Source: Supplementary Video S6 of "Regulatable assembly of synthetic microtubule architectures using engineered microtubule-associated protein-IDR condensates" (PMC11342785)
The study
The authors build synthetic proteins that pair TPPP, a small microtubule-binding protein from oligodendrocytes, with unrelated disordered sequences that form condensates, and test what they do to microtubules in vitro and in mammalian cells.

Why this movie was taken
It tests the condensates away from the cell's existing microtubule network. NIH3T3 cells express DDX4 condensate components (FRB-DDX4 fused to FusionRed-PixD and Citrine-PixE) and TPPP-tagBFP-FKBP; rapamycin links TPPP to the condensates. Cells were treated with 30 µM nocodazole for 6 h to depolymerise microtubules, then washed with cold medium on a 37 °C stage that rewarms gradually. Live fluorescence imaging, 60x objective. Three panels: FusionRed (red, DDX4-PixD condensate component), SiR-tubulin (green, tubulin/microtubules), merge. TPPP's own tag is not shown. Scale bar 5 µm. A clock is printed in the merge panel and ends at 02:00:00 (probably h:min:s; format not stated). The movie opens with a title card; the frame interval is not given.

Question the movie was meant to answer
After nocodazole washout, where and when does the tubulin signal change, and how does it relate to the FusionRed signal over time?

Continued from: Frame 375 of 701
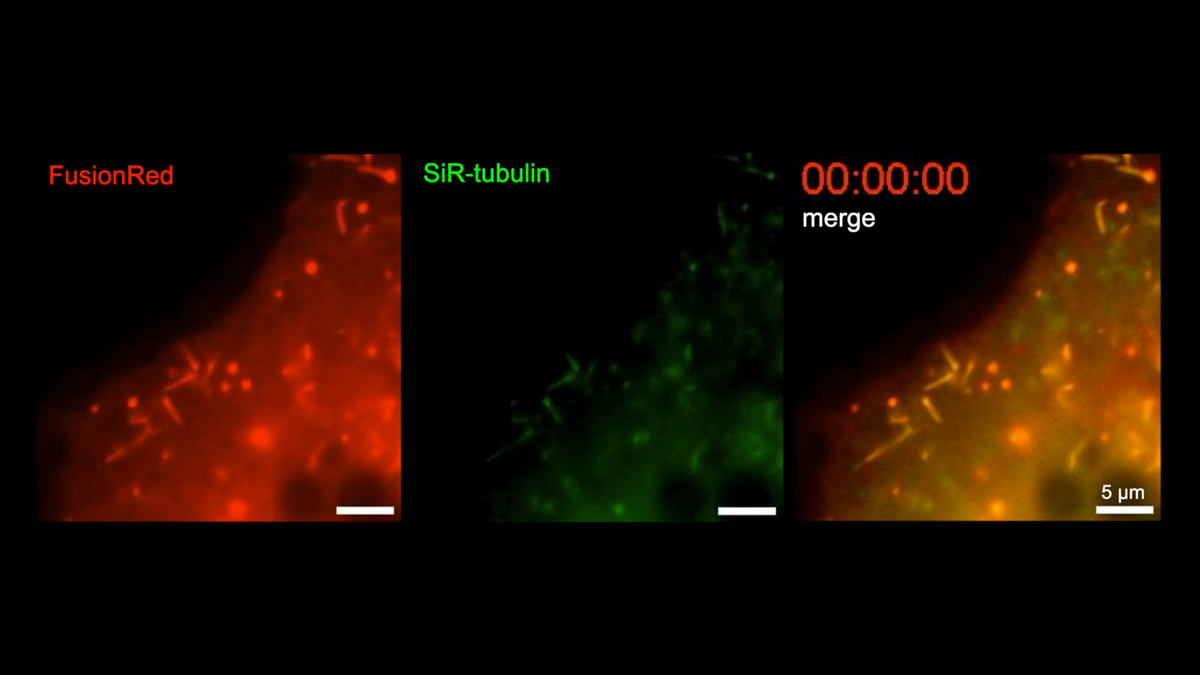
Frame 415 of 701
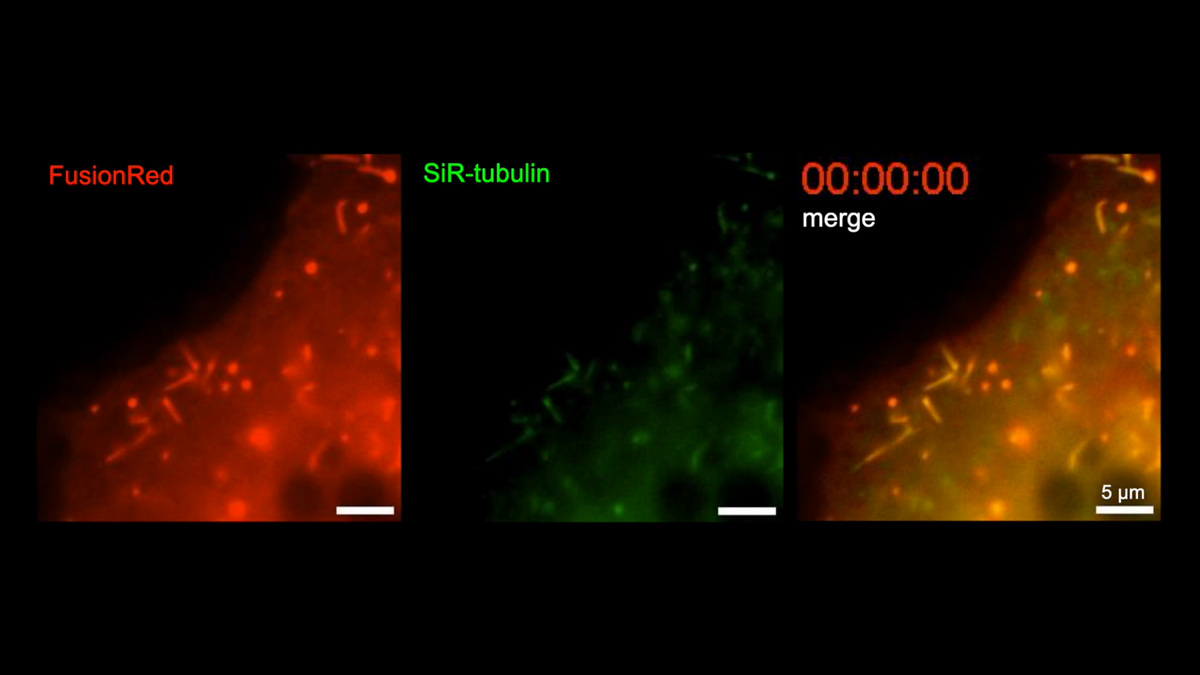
The cell shows no biological change here: the clock stays at 00:00:00, and every rod and DDX4-PixD droplet keeps its position, so this is most likely one time point held on screen. The stillness therefore says nothing about whether the rods are stable, growing or exchanging tubulin, or whether the droplets can move and fuse.

The held image does sharpen the test for this cell. Near its edge, two rods meet in a V, which could mean that both grew from a shared seed or that TPPP-DDX4 crosslinked two separate filaments where they touched. No large round droplet sits at that junction, although a condensate could already have spread along the rods. The three neighbouring droplets, which have weak tubulin spots but no rods, are the more useful sites: if condensates nucleate polymer, tubulin should strengthen within them and rods emerge, whereas capture would bring existing rods to them.

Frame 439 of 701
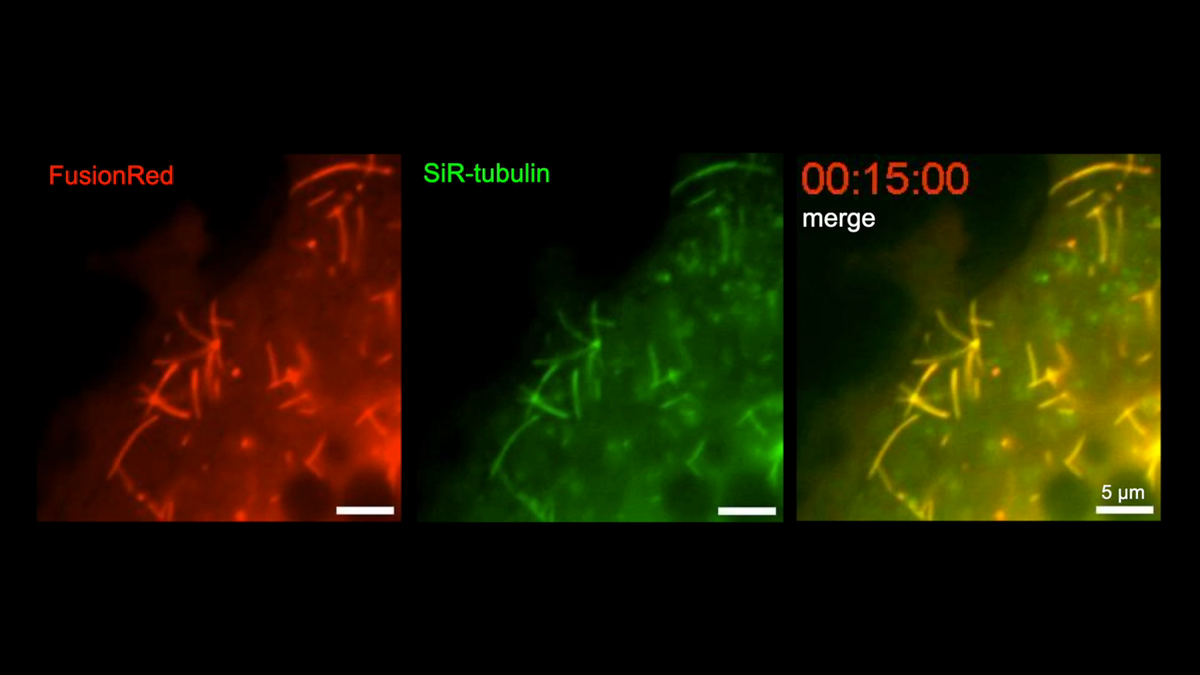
Microtubules are now growing from, or gathering at, several sites in the periphery, as DDX4-PixD moves from droplets onto polymer. By 00:15:00 the short rods have given way to longer, often curved bundles, one near the edge reaching about 6–7 µm, and at least two small star-like arrays have formed there. The V-shaped junction region now holds one, with several arms meeting at a node bright for both SiR-tubulin and FusionRed. Several foci make a single centrosome an unlikely source for all of them, and fit condensate-based nucleation with TPPP bundling better than the first cell's lone aster did.

Of the three neighbouring droplets, only one clearly remains, beside new rods and still weak in tubulin. The others may have seeded, wetted or fused with bundles, but the unseen 15 minutes leave capture and crosslinking possible. Diffuse FusionRed falls by about a fifth, so soluble DDX4-PixD may also feed the bundles, though bleaching or spreading of the cell could lower it too. SiR-tubulin also rises diffusely, so dye uptake may add to the brightening; the longer bundles are firmer evidence of assembly. Beyond the old edge, the cell extends a thin protrusion containing diffuse FusionRed but no clear bundles.

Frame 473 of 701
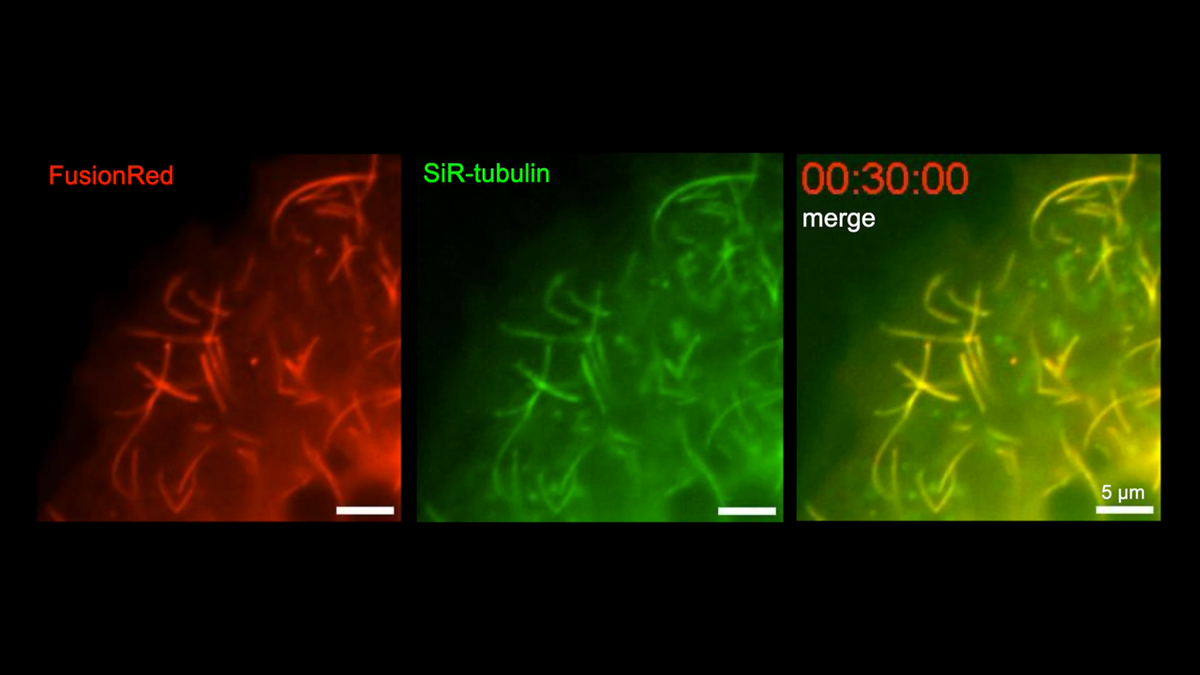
The cell keeps assembling microtubules from many peripheral sites, and neighbouring arrays are starting to join. Between 00:15 and 00:30 the two star-like arrays persist while curved bundles multiply around them, and another small star appears near the upper bundles. The lower star now looks continuous with the long bundle that had ended just short of it. That fits growth across the gap or TPPP-DDX4 crosslinking on contact, so a node need not be where all its arms were nucleated.

DDX4-PixD follows nearly all the bundles, with few droplets left and a dimmer upper node, probably as node material spreads along new lattice. One droplet beside these arrays persists with only weak tubulin and no rods, so condensates clearly differ in whether they form or bind visible filaments.

Several bundles bend into arcs and hooks, probably through growth against obstacles, motor forces or cortical flow. The cell has also spread broadly past its old edge, absorbing the earlier protrusion, and a few bundles extend into this new margin.

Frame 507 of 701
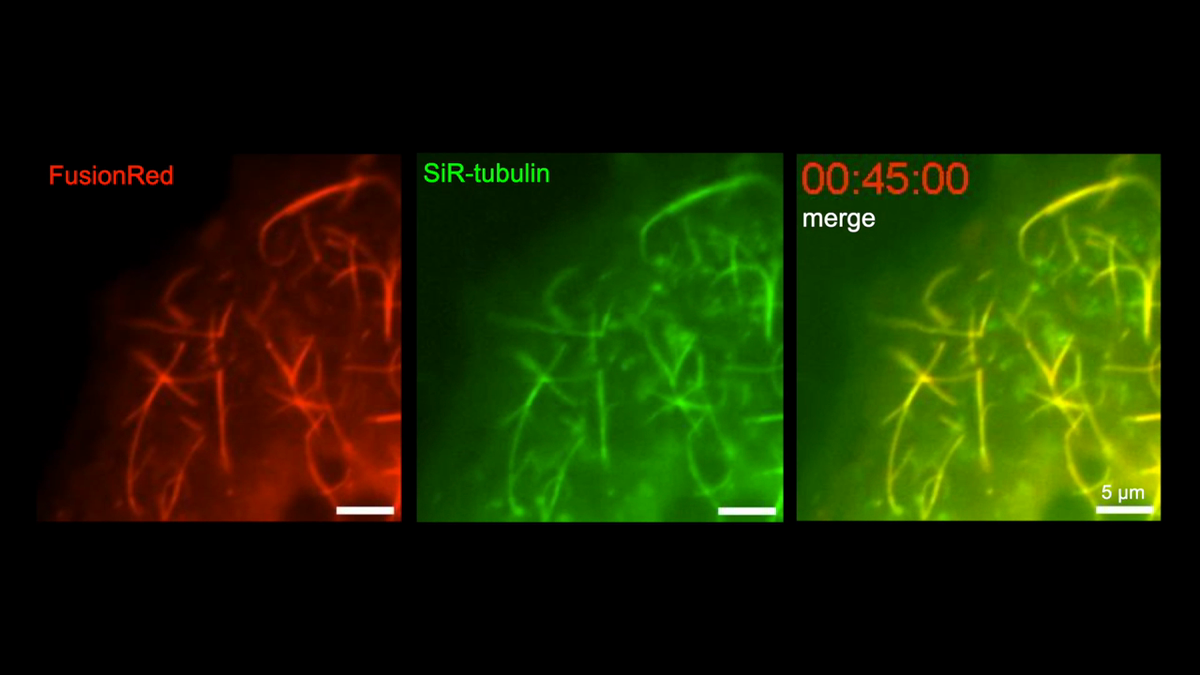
The cell is now consolidating its scattered microtubules into fewer, longer bundles. Between 00:30 and 00:45, the short parallel rods below the upper node give way to one straight bundle about 8 µm long. Inward of it, a small V of rods becomes a many-armed array continuous with a looping bundle. Probably TPPP-DDX4 zippers neighbouring filaments together while their ends grow, although the unseen steps leave loss of some rods possible.

The two original nodes diverge. The lower star keeps its place and most of its arms, whereas the upper one fades and loosens, so a node can be a temporary crosslink as well as a lasting organiser.

The isolated droplet is gone, and DDX4-PixD now lies mainly on bundles. It may have wetted nearby polymer, dispersed or left focus, so its loss does not prove nucleation. A few tubulin-bright puncta still carry little FusionRed, possibly dye in vesicles. SiR-tubulin background now rises beyond the cell edge as well, so bundle length and layout report assembly better than brightness does. The bundle near the upper edge curls tightly at its tip, suggesting growth or force against a constraint.

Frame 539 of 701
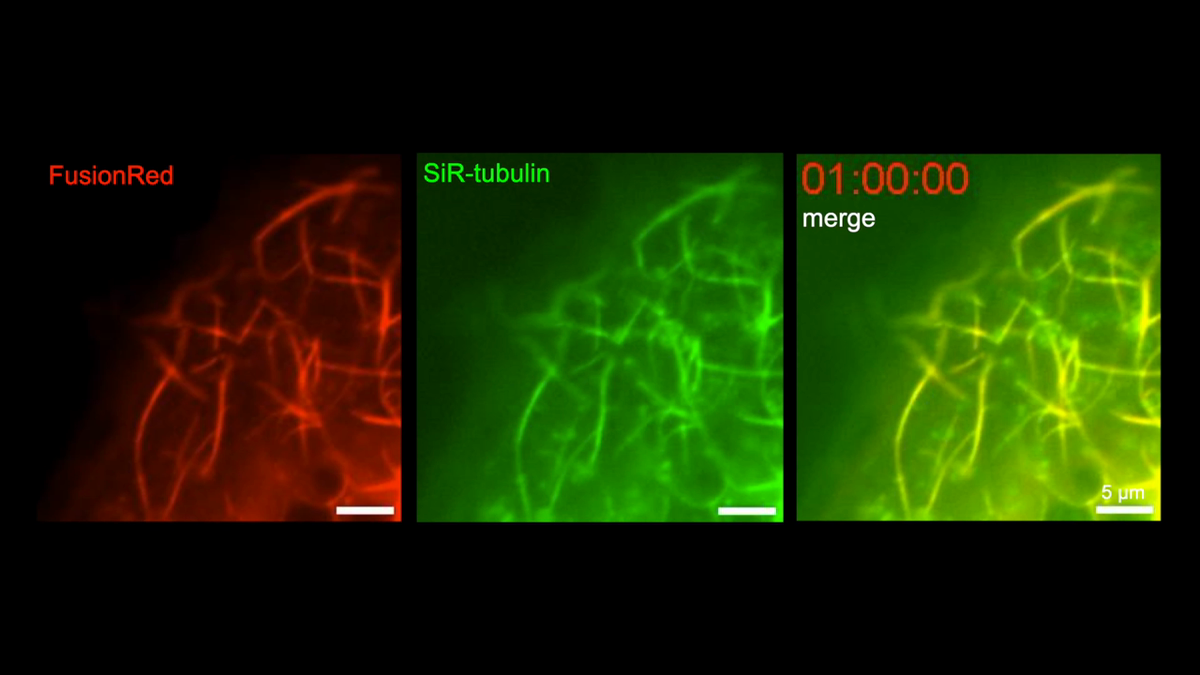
The cell is linking its separate arrays into a connected mesh, and its bundles are bending and shifting as they join. Between 00:45 and 01:00, the inner V of rods gives way to several near-parallel strands, as expected if TPPP-DDX4 zippers filaments side by side, and a long bundle from deeper in the cell now reaches them. The straight 8 µm bundle has bowed, with its lower end beside a neighbour, while a sharp zigzag forms near the old upper node. Such kinks suggest short, stiff bundles joined at angles or buckled by motors or cortical flow, rather than smooth growth from one organiser.

The lower star keeps its node and its long curved arm, but its short arms are weaker or rearranged, so the junction outlasts some of the filaments attached to it.

DDX4-PixD continues to follow most bundles, with no clear large droplets left. One tubulin-rich tangle above the parallel strands carries comparatively little FusionRed, so polymer and condensate material need not match everywhere, although clustered dye in vesicles could contribute.

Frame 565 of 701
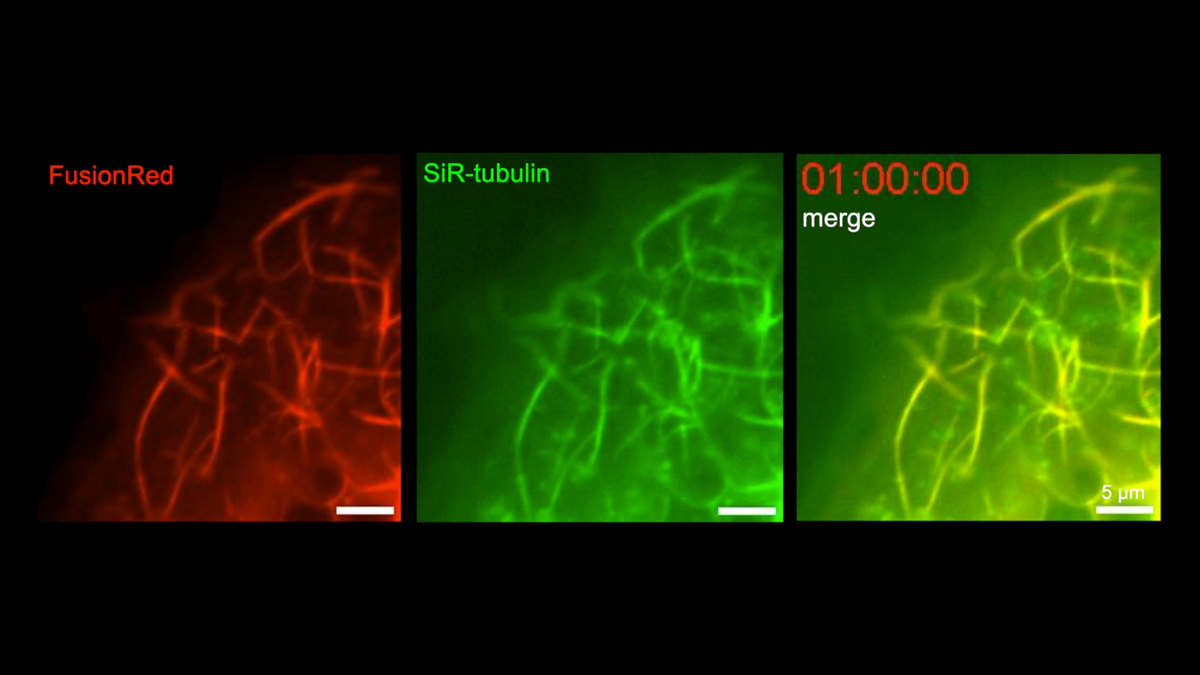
The cell shows no biological change here: the clock stays at 01:00:00 and every bundle, kink and junction keeps its place, so this is most likely one time point held on screen. The stillness therefore cannot show that the mesh has stabilised or that DDX4-PixD has stopped exchanging on it.

The held view does qualify my account of a connected mesh. At the base of the near-parallel strands, several arms still converge on a node rich in both DDX4-PixD and tubulin, so star-like foci persist within the mesh. At this stage such a node could be a seeding site whose droplet has spread along its products, or a place where TPPP-DDX4 has crosslinked the ends of bundles made elsewhere. Its position and arm number at the next time point would show whether it lasts, though not where its filaments were nucleated.

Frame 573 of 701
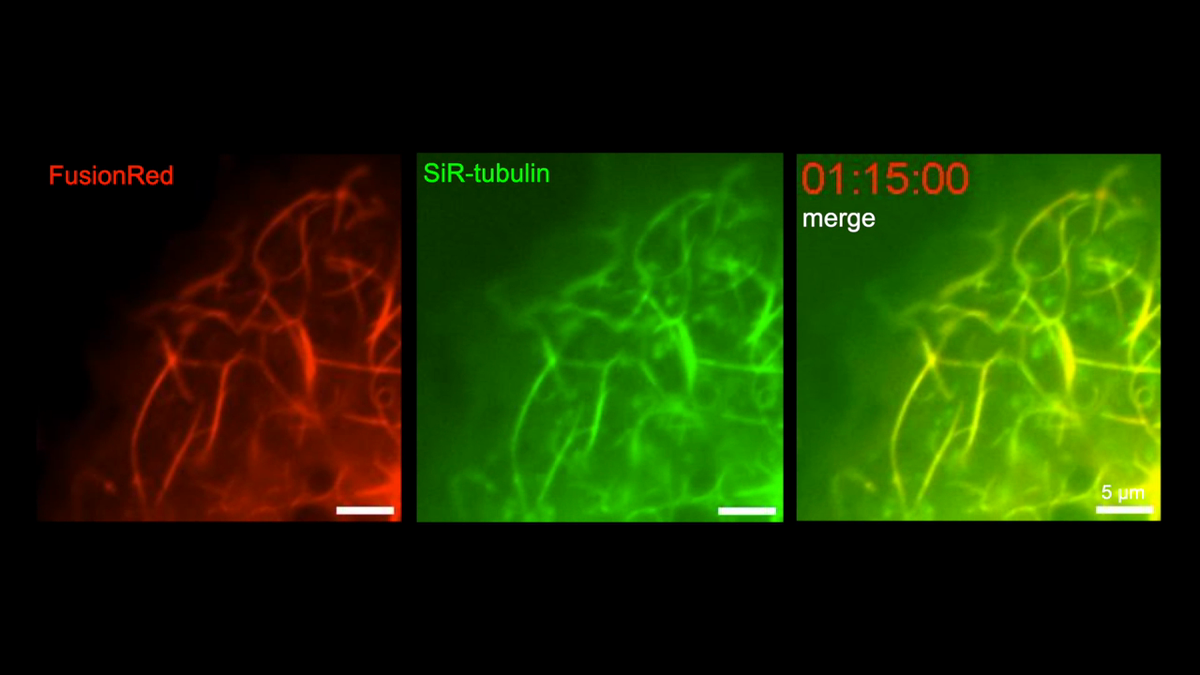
The cell is compacting its mesh by zippering neighbouring bundles. Between 01:00 and 01:15, the near-parallel strands give way to one thick, tapering cable about 6 µm long, rich in both SiR-tubulin and DDX4-PixD and still joined to the long bundle from deeper in the cell. Probably TPPP-DDX4 crosslinks pull filaments side by side, though new growth could add to the cable.

The many-armed node at the strands' base does not persist as a distinct star: only a hazy patch with a curved bundle remains there, so its arms may have been drawn into the cable, rearranged or left focus. By contrast, the lower star heading the long curved arm stays sharp with several short arms, one now reaching toward the bowed bundle, so star-like nodes differ in how long they last.

Tubulin-rich puncta beside the cable still carry little FusionRed, favouring dye in vesicles over bundled polymer. The zigzag has softened into a longer, angular link to the cable, fitting flexible joints between stiff bundles.

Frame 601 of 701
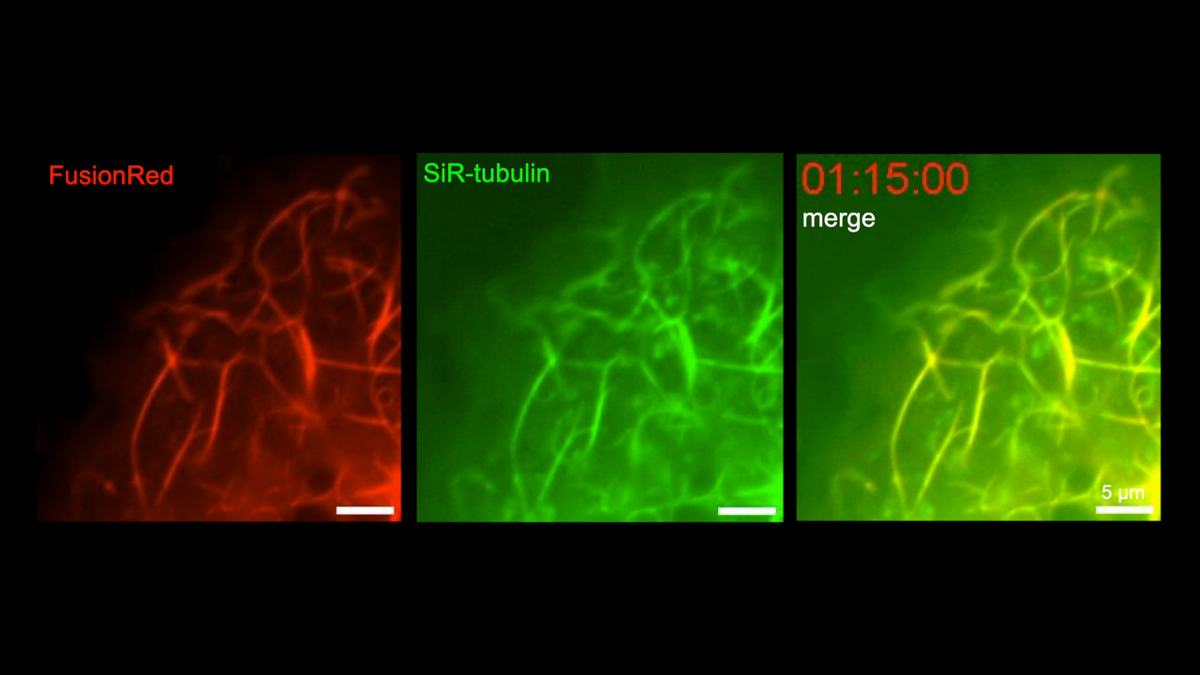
The cell shows no biological change here: the clock stays at 01:15:00 and every bundle, node and cable keeps its place, so this is most likely one time point held on screen. The stillness cannot show that zippering has finished or that DDX4-PixD has stopped exchanging on the lattice.

The held view does show how sharply the cell can bend its bundles. Deeper in the cell, near the long bundle that meets the thick cable, DDX4-PixD outlines a small ring about 1.5–2 µm across, and SiR-tubulin appears to curl there too. Relaxed microtubules are stiff over far longer distances, so such a loop probably needs motor forces, confinement or TPPP-DDX4 crosslinks to hold it closed. It could instead be condensate or dye around a vesicle. If it is a bent bundle, it should open, or stay joined to neighbouring filaments, at the next time point.

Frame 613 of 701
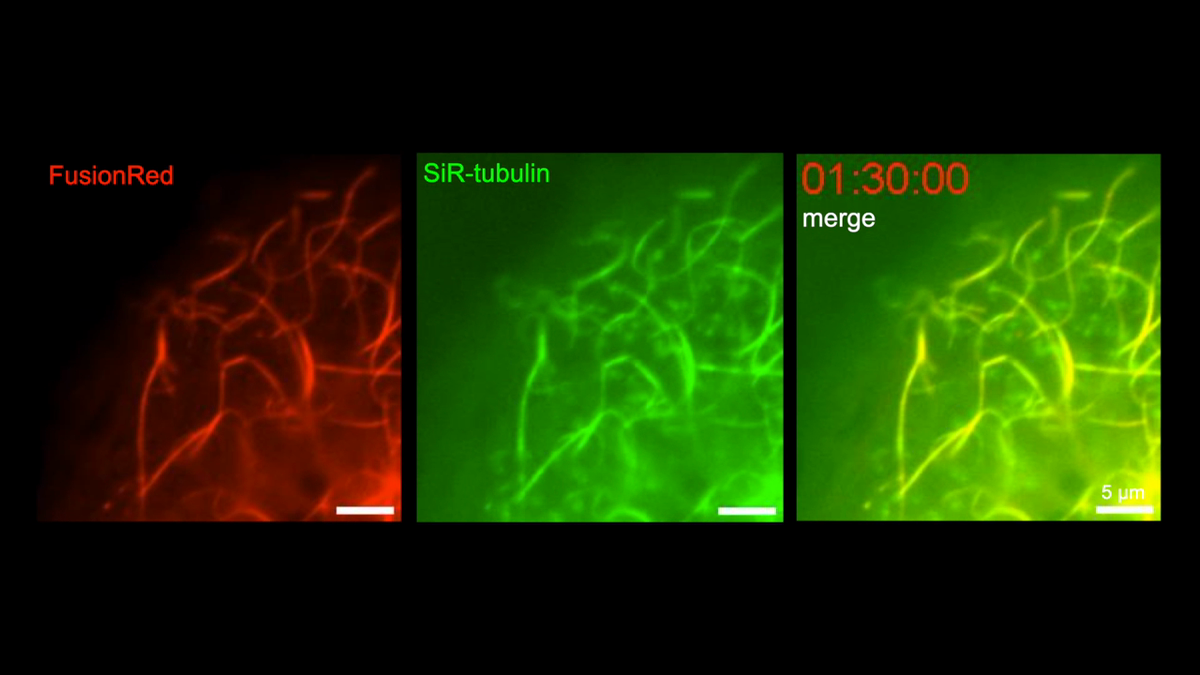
The cell keeps rearranging its peripheral mesh while the thick cable holds together, so joints turn over faster than the best-bundled segments. Between 01:15 and 01:30 the cable bows a little but stays joined to the long bundle from deeper in the cell. By contrast, the lower star loses its link toward the angular bundles and most of its short arms, leaving a bright, blunt end on the long arm. Two leaning rods are replaced by one long diagonal bundle meeting that arm's far end, and stiff segments now form a sharp-cornered arch toward the cable.

Probably TPPP-DDX4 lets bundles slide, pivot and re-zipper under motor or cortical forces. Near the upper edge, a continuous arc gives way to shorter pieces, including an isolated rod about 2.5 µm long carrying both signals; breakage, local assembly or focus could explain these.

The small ring is no longer distinct, so a bent bundle and a vesicle remain possible.

